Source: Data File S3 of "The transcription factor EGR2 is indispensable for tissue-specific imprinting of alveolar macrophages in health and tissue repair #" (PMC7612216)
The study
The authors delete the transcription factor gene Egr2 in myeloid cells of mice and test what this does to alveolar macrophages, the macrophages of the lung airspaces.

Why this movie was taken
It compares the behaviour of immune cells in live precision-cut lung slices imaged ex vivo. Left panel, Cre-: Egr2fl/fl control. Right panel, Cre+: Lyz2Cre/+.Egr2fl/fl, in which myeloid cells lack Egr2. Colours: Hoechst (blue, nuclei), CD31 (white, endothelium), Ly6G (yellow, neutrophils), CD11c (red, used to identify alveolar macrophages), CD11b (cyan, myeloid cells including neutrophils), CD45 (magenta, leukocytes). The legend gives red outlines for segmented macrophages, yellow outlines for segmented neutrophils, and blue-to-red lines for tracks coloured by time. Scale bars 30 µm. Each panel has its own clock, and the two do not read the same time in the frames seen; the frame interval and total duration are not stated.

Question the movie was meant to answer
How do CD11c+ macrophages and Ly6G+ neutrophils behave over time in the slices, and does macrophage behaviour differ between the two genotypes?

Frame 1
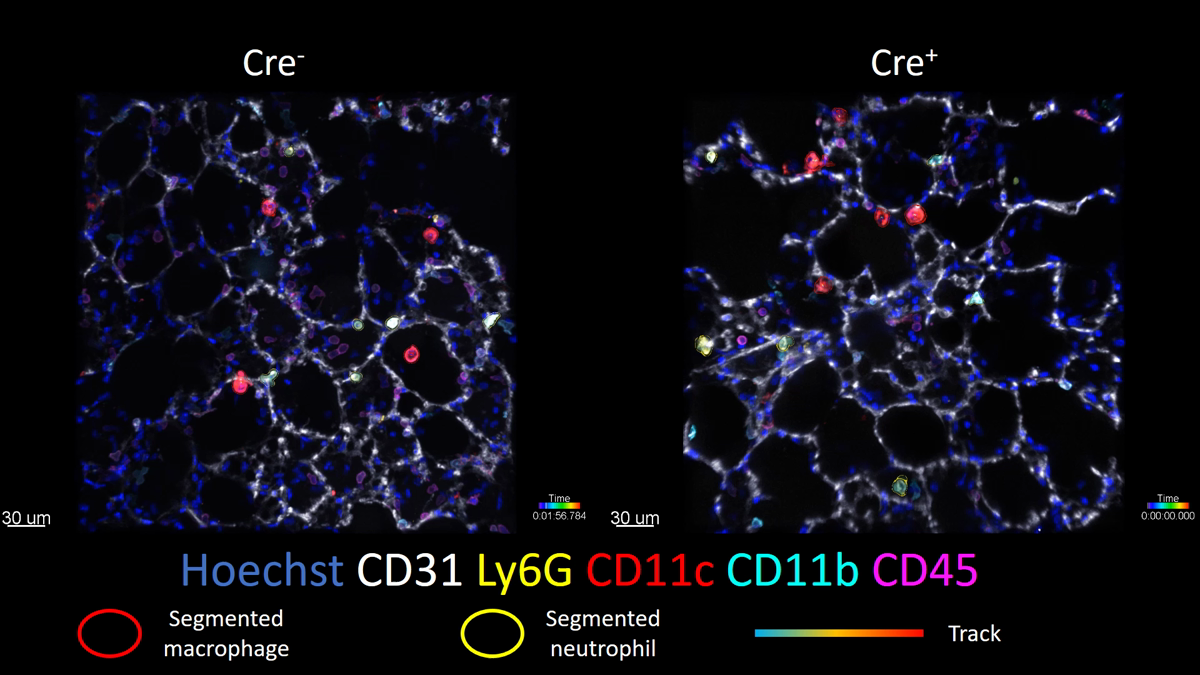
The lung's gas-exchange surface is at rest in both slices: CD31+ capillary endothelium outlines open alveoli, and immune cells sit in the airspaces and within the septa. Alveolar macrophages normally patrol the air side of the epithelium, clearing particles and spent surfactant, while neutrophils wait in the capillaries and migrate when cued. A cut slice has no blood flow or breathing, so neutrophils that change place here should mostly be crawling under their own power.

The experiment asks whether macrophages lacking Egr2, a transcription factor that may help set their tissue identity, still behave like resident cells. Egr2-deficient lungs still contain large, rounded CD11c+ cells against alveolar walls, as do controls, where one cell appears to lie free in an airspace. Loss of Egr2 therefore has not abolished CD11c+ cells in this location, though CD11c alone cannot prove that their identity is normal. One Cre+ cell has an irregular edge, possibly a protrusion or an overlapping neighbour.

Smaller Ly6G+ CD11b+ neutrophils are scattered mainly along septa and in thicker tissue, among other CD45+ leukocytes, with no obvious swarm. A handful of macrophages per field cannot establish a difference in abundance, and motility cannot be judged from one frame.

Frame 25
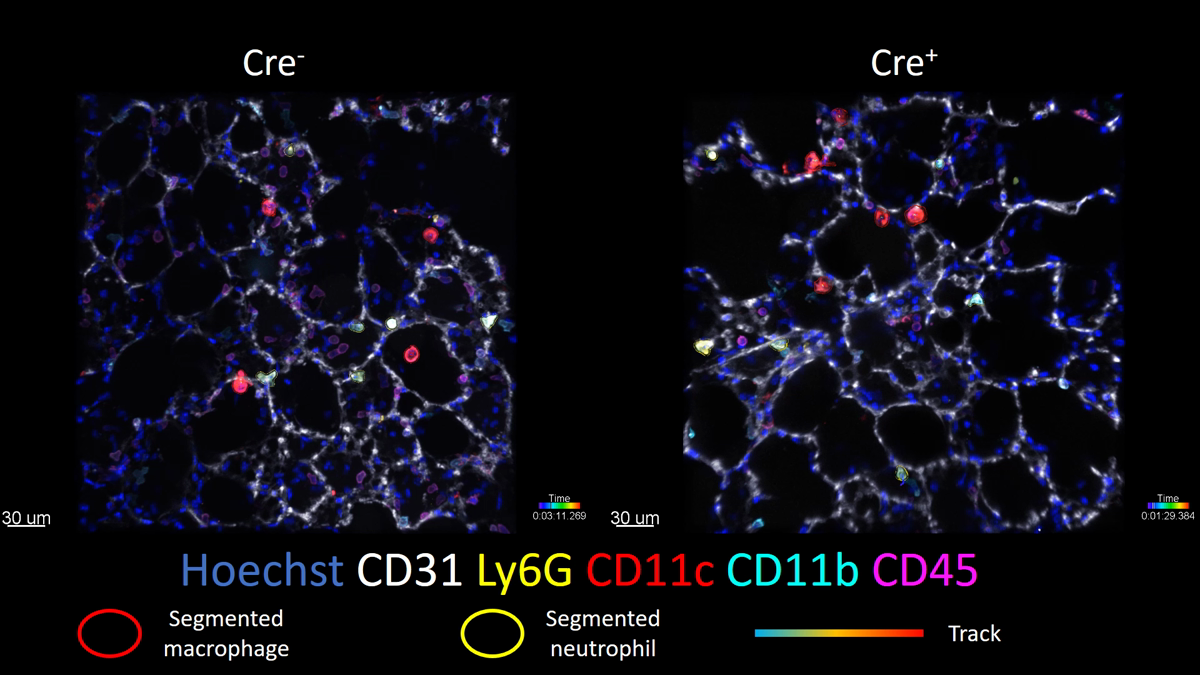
Neutrophils are the active cells over this minute or so, while the rounded macrophages of both genotypes hold their ground. In the Egr2-deficient slice, the Ly6G+ cell in the thick, CD31-rich tissue goes from rounded to elongated, then flattens along a new axis with little net displacement. It is probably rearranging its actin cortex to probe confined surroundings. Another, lower in the tissue, elongates, contracts and advances roughly 10 µm to a nearby alveolar wall, in two steps of about 5 and 7 µm. The surrounding capillaries stay put, so this is crawling rather than tissue drift, though some of the shrinkage could reflect the cell leaving the focal plane. Others reshape in place.

The rounded CD11c+ macrophages in both slices keep their positions and form, including the control cell in its airspace, and the irregular Cre+ cell keeps its extension. Not every CD11c+ cell is so quiet: in the central, cell-rich tissue of the Egr2-deficient slice, a dim CD11c+ CD45+ cell turns from a faint strand into a small ring, by reshaping or by entering the focal plane. It could be an interstitial macrophage or dendritic cell. Control neutrophils stay near their starting positions, but cells are few, so no genotype difference can be claimed.

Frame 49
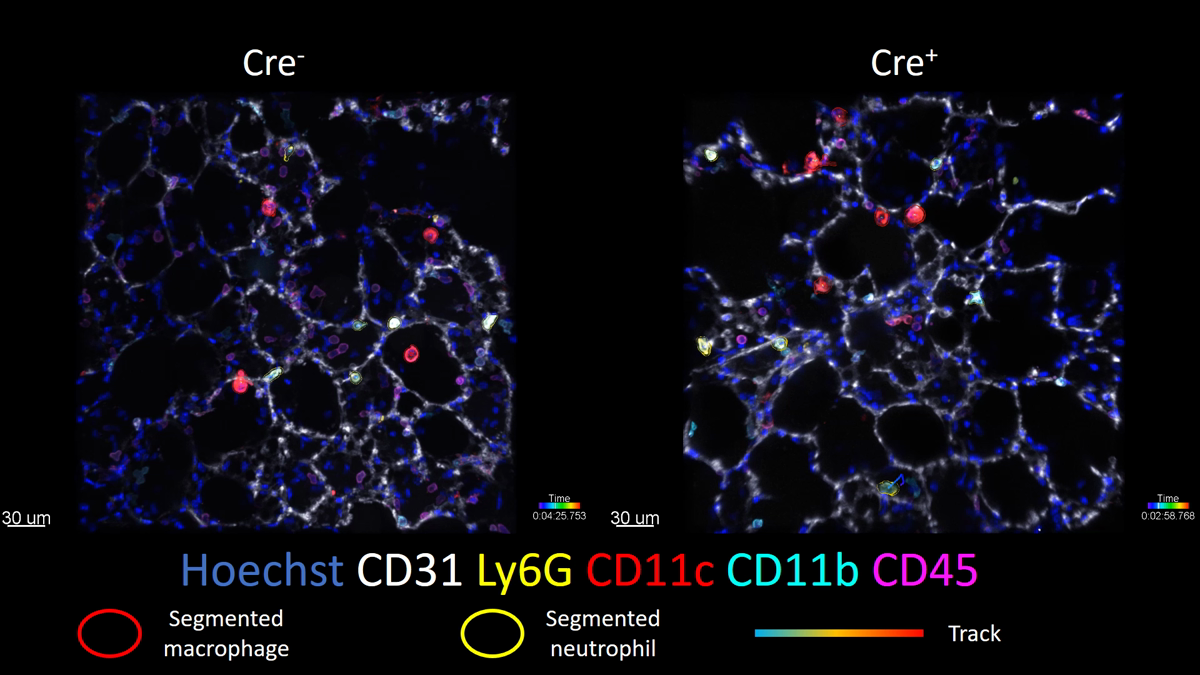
Neutrophils keep crawling while the bodies of the macrophages stay put. In the Egr2-deficient slice, the Ly6G+ cell that had reached an alveolar wall reverses and crawls back across the tissue. It covers roughly 17 µm in three successive steps of increasing size, spread over the whole minute and a half, and broadens as it goes; its track bends at the turn. The surrounding capillaries hold position, so this is active motility. A direct reversal suggests that the cell rebuilt its actin-rich front on the opposite side, probably searching rather than following a steady gradient.

Other Egr2-deficient neutrophils reshape in place. Control neutrophils also change shape: one lengthens along an alveolar septum and shifts several micrometres, probably squeezing through a narrow space, and another becomes more compact. Neutrophil activity is therefore not confined to the mutant slice.

CD11c+ macrophages show no net displacement, consistent with sessile behaviour in both genotypes over these few minutes. Sessile does not mean inert, however: one large Egr2-deficient macrophage against an alveolar wall pushes out a thin, dim veil of CD11c+ membrane, first on one side and then on another, while control outlines barely change.

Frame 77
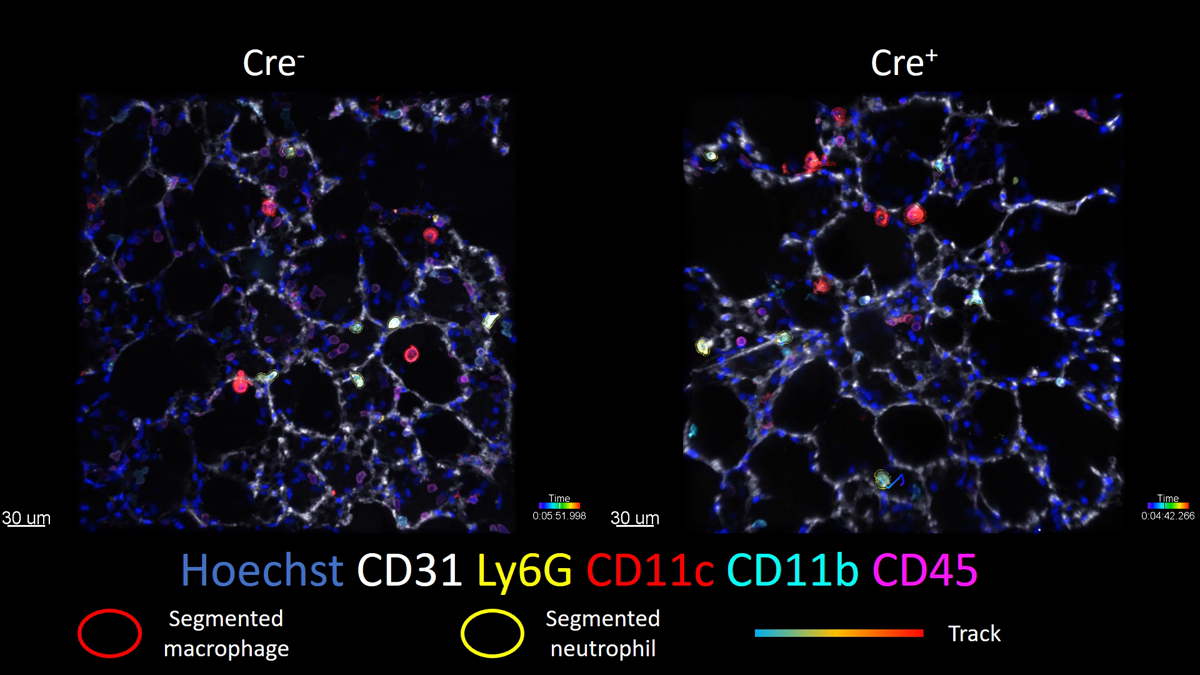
Neutrophils continue to crawl in both genotypes while the macrophages stay anchored. The Egr2-deficient Ly6G+ cell that reversed now turns again and covers roughly 11 µm within one half-minute sampling step, then rounds up and settles back a few micrometres. Its kinked track suggests local searching rather than steady chemotaxis. Another, in the thick CD31-rich tissue, shifts about 5 µm while the vessels stay fixed. A CD11b+ cell not outlined as a neutrophil also slides several micrometres along a septum.

In the control slice, the neutrophil stretched along a septum first bunches up, then extends again and shifts roughly 7 µm along the wall. That fits an extend-and-contract crawl, probably driven by actin at the front and myosin at the rear. Its new front points toward a CD11c+ macrophage without reaching it, so this does not show recruitment.

Both slices were sampled about every 29 seconds, so cells within a slice change in shared steps and faster movements between samples are hidden.

CD11c+ macrophages, including the irregular Egr2-deficient cell, keep their positions. The large Egr2-deficient macrophage withdraws its thin membrane veil by the end, so it is adjusting its edge on the spot.

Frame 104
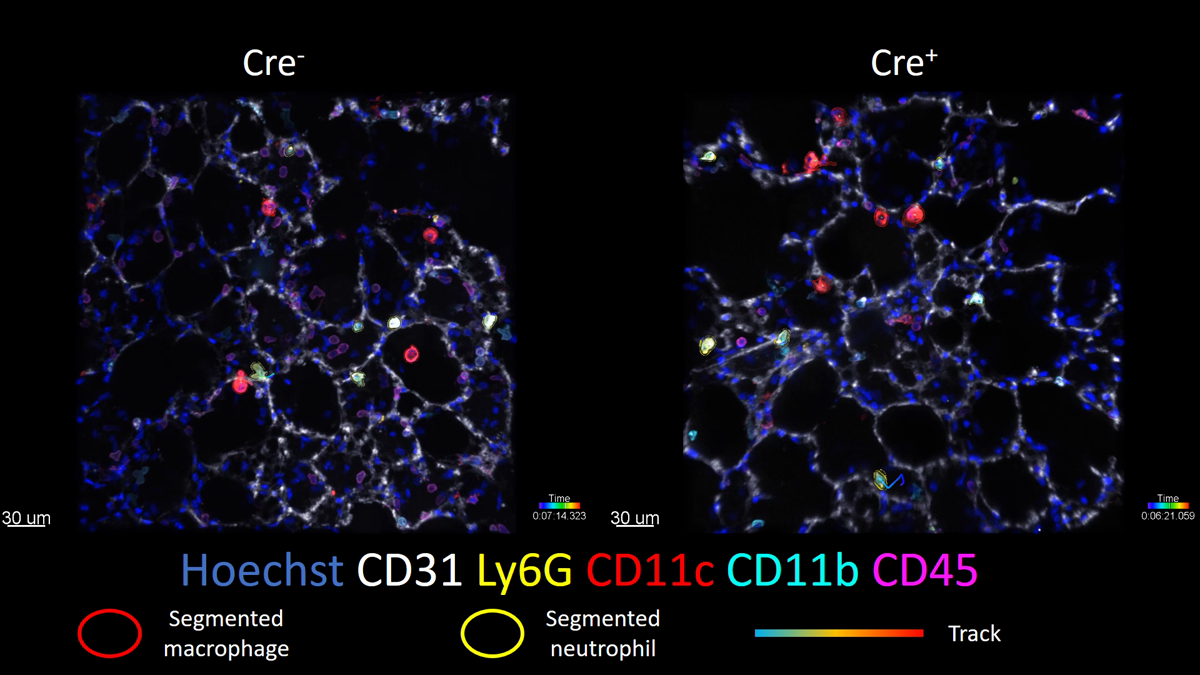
The control neutrophil beside the septal CD11c+ macrophage now reaches for it. Its body stretches along the septum to roughly 25 µm, until its tip touches or overlaps the macrophage's edge, then within half a minute it draws that arm back and throws broad new lobes off the septum. Its centre ends several micrometres nearer. This looks like a cell testing one direction and switching to another, probably by building competing actin-rich fronts. The macrophage neither extends nor moves in response, so proximity alone shows neither engulfment nor signalling.

Nearby, at the outer septum, a CD11b+ cell with little Ly6G spreads and begins to shift.

In the Egr2-deficient slice, the neutrophil with the kinked track elongates but barely advances, suggesting it is repolarising after its earlier turns. The neutrophil in the thick CD31-rich tissue lengthens late, again with little displacement, probably as it fits between vessels and matrix.

Alveolar macrophages of both genotypes remain in place, including the irregular Egr2-deficient cell. The large Egr2-deficient macrophage again spreads a thin veil from one side. Egr2 loss still produces no visible change in macrophage displacement, although slow migration could escape a recording of minutes.

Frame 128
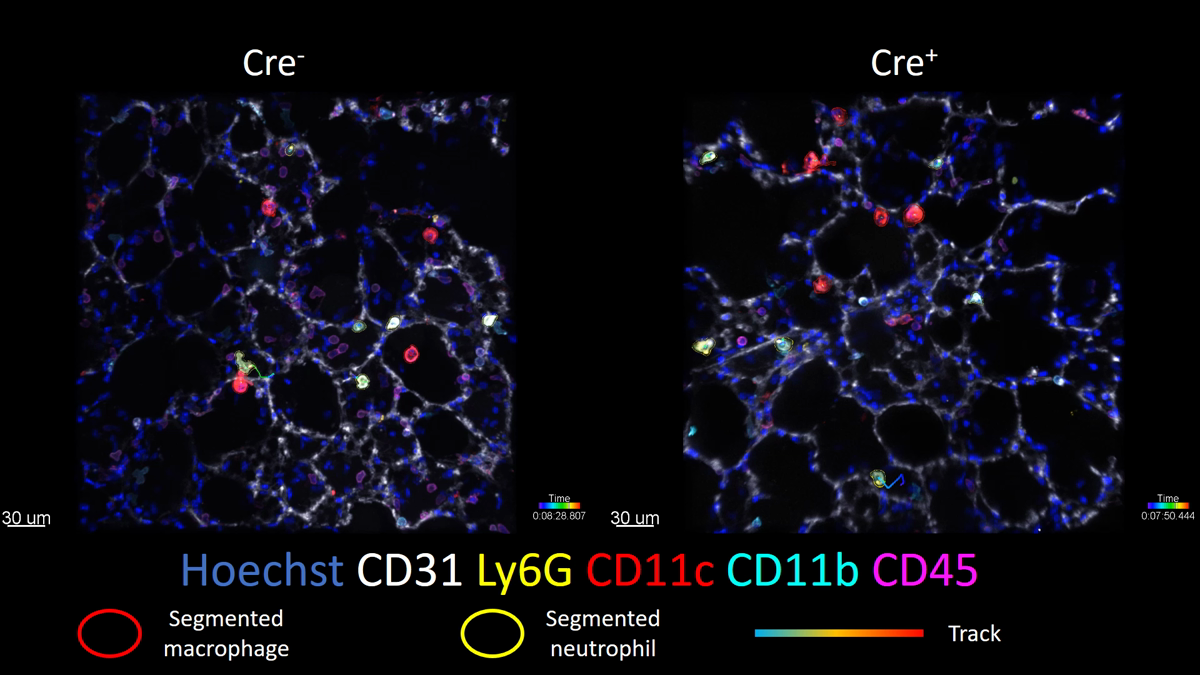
The control neutrophil beside the septal CD11c+ macrophage now travels as well as spreads, moving roughly 14 µm in three half-minute steps. The first brings one of its lobes up against the macrophage, the second lays its body over the macrophage's upper side, and the third stretches it away into an irregular, elongated form whose rear still touches. Nearby CD31+ capillaries stay fixed, so this is active crawling. Overlap in projection makes contact plausible for about a minute, but the neutrophil remains distinct, with no sign of engulfment, and the macrophage neither moves nor visibly reaches out. The neutrophil may be drawn to it or simply passing.

Another control neutrophil spreads about 10 µm out from a septal corner, then rounds up partway back, completing another extend-and-contract cycle. At the outer septum, a CD11b+ cell with little Ly6G crawls toward a neutrophil. Egr2-deficient neutrophils mainly reshape.

Alveolar macrophages of both genotypes hold position, so neutrophil traffic passes around anchored cells. In the Egr2-deficient slice, the dim CD11c+ CD45+ cell in the central tissue ends with a short spike toward rounded CD45+ neighbours. It is clearly reshaping, and is probably an interstitial macrophage or dendritic cell rather than an alveolar macrophage.

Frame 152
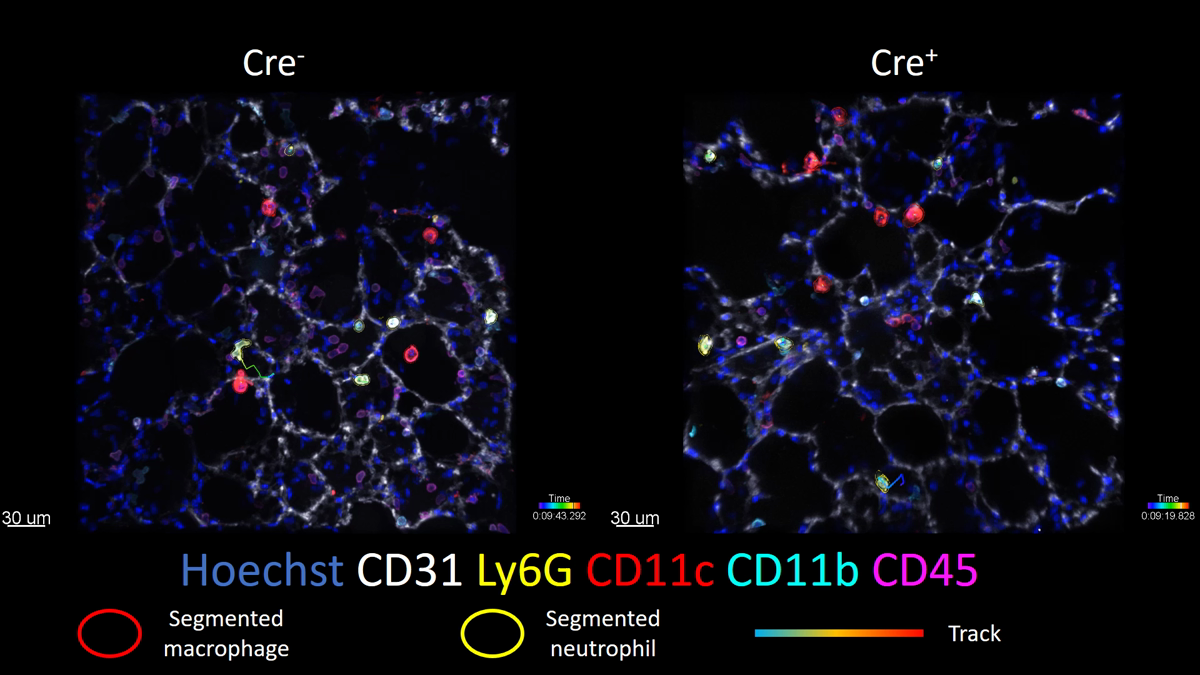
The control neutrophil beside the septal CD11c+ macrophage now crawls away from it. The Ly6G+ cell advances roughly 11 µm in two steps over the first two-thirds of the interval, then pauses, still elongated and irregular. A clear gap opens between the two cells. The earlier contact, if real, was therefore brief and ended without engulfment or stable attachment. The macrophage stays put and does not follow. The small CD11c+ lobe on its upper side, which the neutrophil had covered, looks just as it did when the recording began, so it is not a response to the visit. The departure favours passage along the tissue over attraction to this macrophage.

At the outer septum, the CD11b+ cell with little Ly6G completes its approach and tucks in against the neutrophil there. Two other control neutrophils lengthen along changing axes with little net travel. The Egr2-deficient cell with the kinked track shifts only a micrometre or two.

Alveolar macrophages of both genotypes remain in place, but they are not equally quiet. The large Egr2-deficient one extends its thin veil into a longer lobe, and the CD11c+ CD45+ cell in the central tissue drapes a fine process onto its rounded CD45+ neighbours. Control macrophages keep almost fixed outlines.

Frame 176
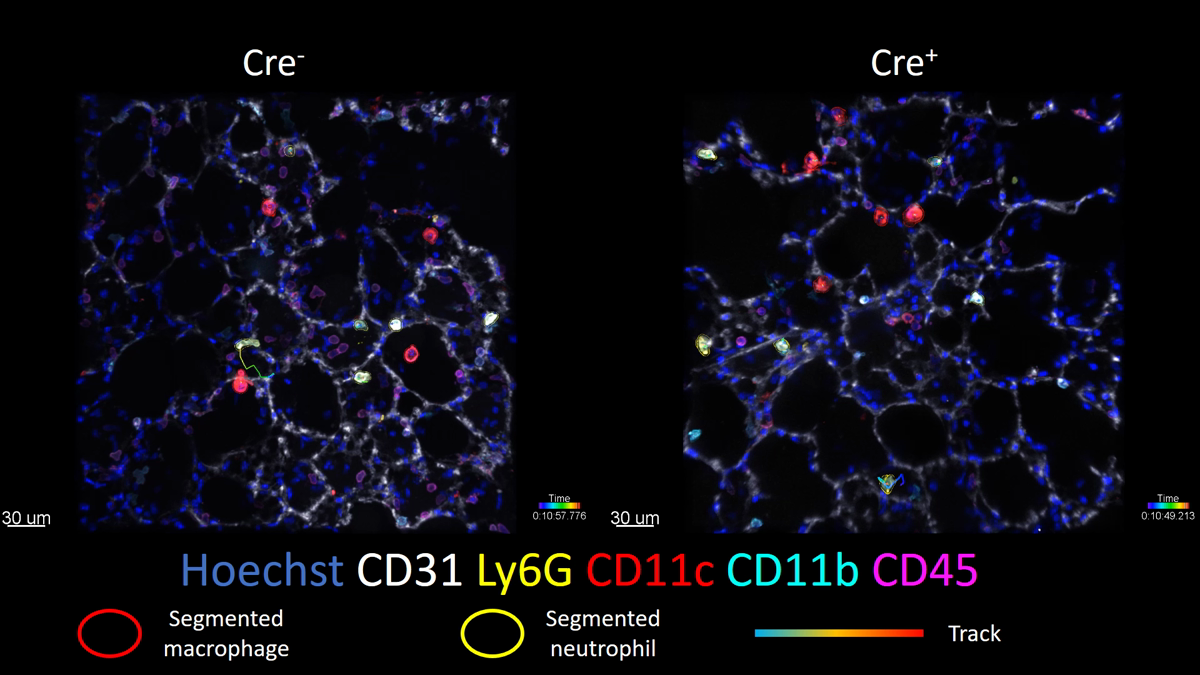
Neutrophils keep remodelling while alveolar macrophages of both genotypes remain anchored. The control Ly6G+ cell that left the septal CD11c+ macrophage goes only a few micrometres further away, then gathers its irregular body into an elongated form lying across its recent path. Its track lengthens little, so it is probably repolarising, its actin-rich front rebuilt in a new direction. The gap to the macrophage persists, and the macrophage does not follow, which supports passing contact over attraction.

In the Egr2-deficient slice, the neutrophil in thick CD31-rich tissue lengthens early, then becomes compact again with little net travel. The cell with the kinked track turns angular, shifting only a few micrometres, and another near the upper septum changes from rounded to elongated. A CD11b+ cell with little visible Ly6G, lying on an alveolar wall at the tissue edge, shrinks and then enlarges, as it has done repeatedly; it may be spreading and retracting, or crossing the focal plane.

The CD11c+ CD45+ cell in the central tissue draws in its fine process and rounds up. The alveolar macrophages, including the irregular Egr2-deficient cell, show no displacement, though the large Egr2-deficient one keeps remodelling its thin veil. Egr2 loss has not set macrophages crawling.

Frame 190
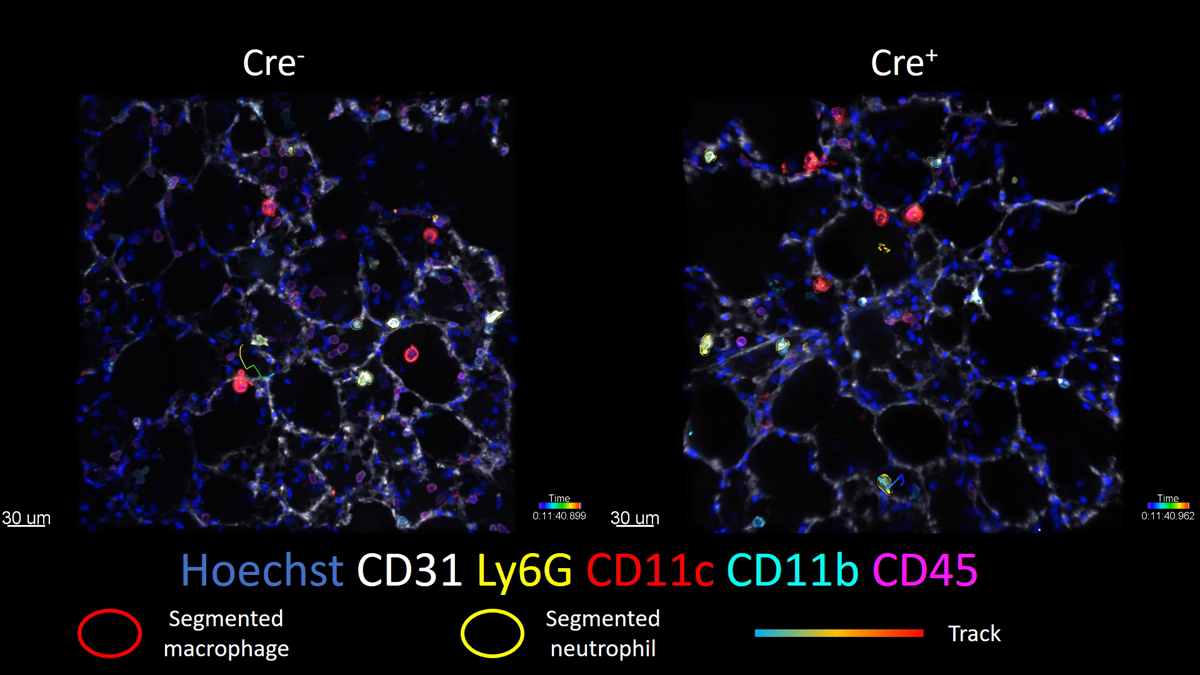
The control neutrophil that was repolarising near the septal CD11c+ macrophage now sets off on its new axis. It steps roughly 8 µm sideways in the first half of the interval, then slows as a shorter, irregular cell. Its drawn track does not follow this step, but the vessels stay fixed, so the turn looks real. The move fits the rebuilt actin-rich front I suggested earlier, and the macrophage again neither follows nor reaches out. Another control neutrophil, on the outer septum, stretches into a spindle.

In the Egr2-deficient slice, two neutrophils near the tissue margin become more compact and shift a few micrometres. Of two CD11b+ cells with little Ly6G that have sat on alveolar walls at the margin throughout, one shrinks to a speck, probably by retracting or crossing the focal plane, and the other rounds up and looks larger. Neutrophil outlines in an empty airspace enclose no convincing cell, so I would not count an arrival.

Alveolar macrophages of both genotypes remain anchored at almost the same clock time, about 11.7 minutes. Egr2 loss has produced no visible difference in their displacement. The large Egr2-deficient macrophage still pushes out a thin pointed veil, whereas control outlines stay nearly fixed.

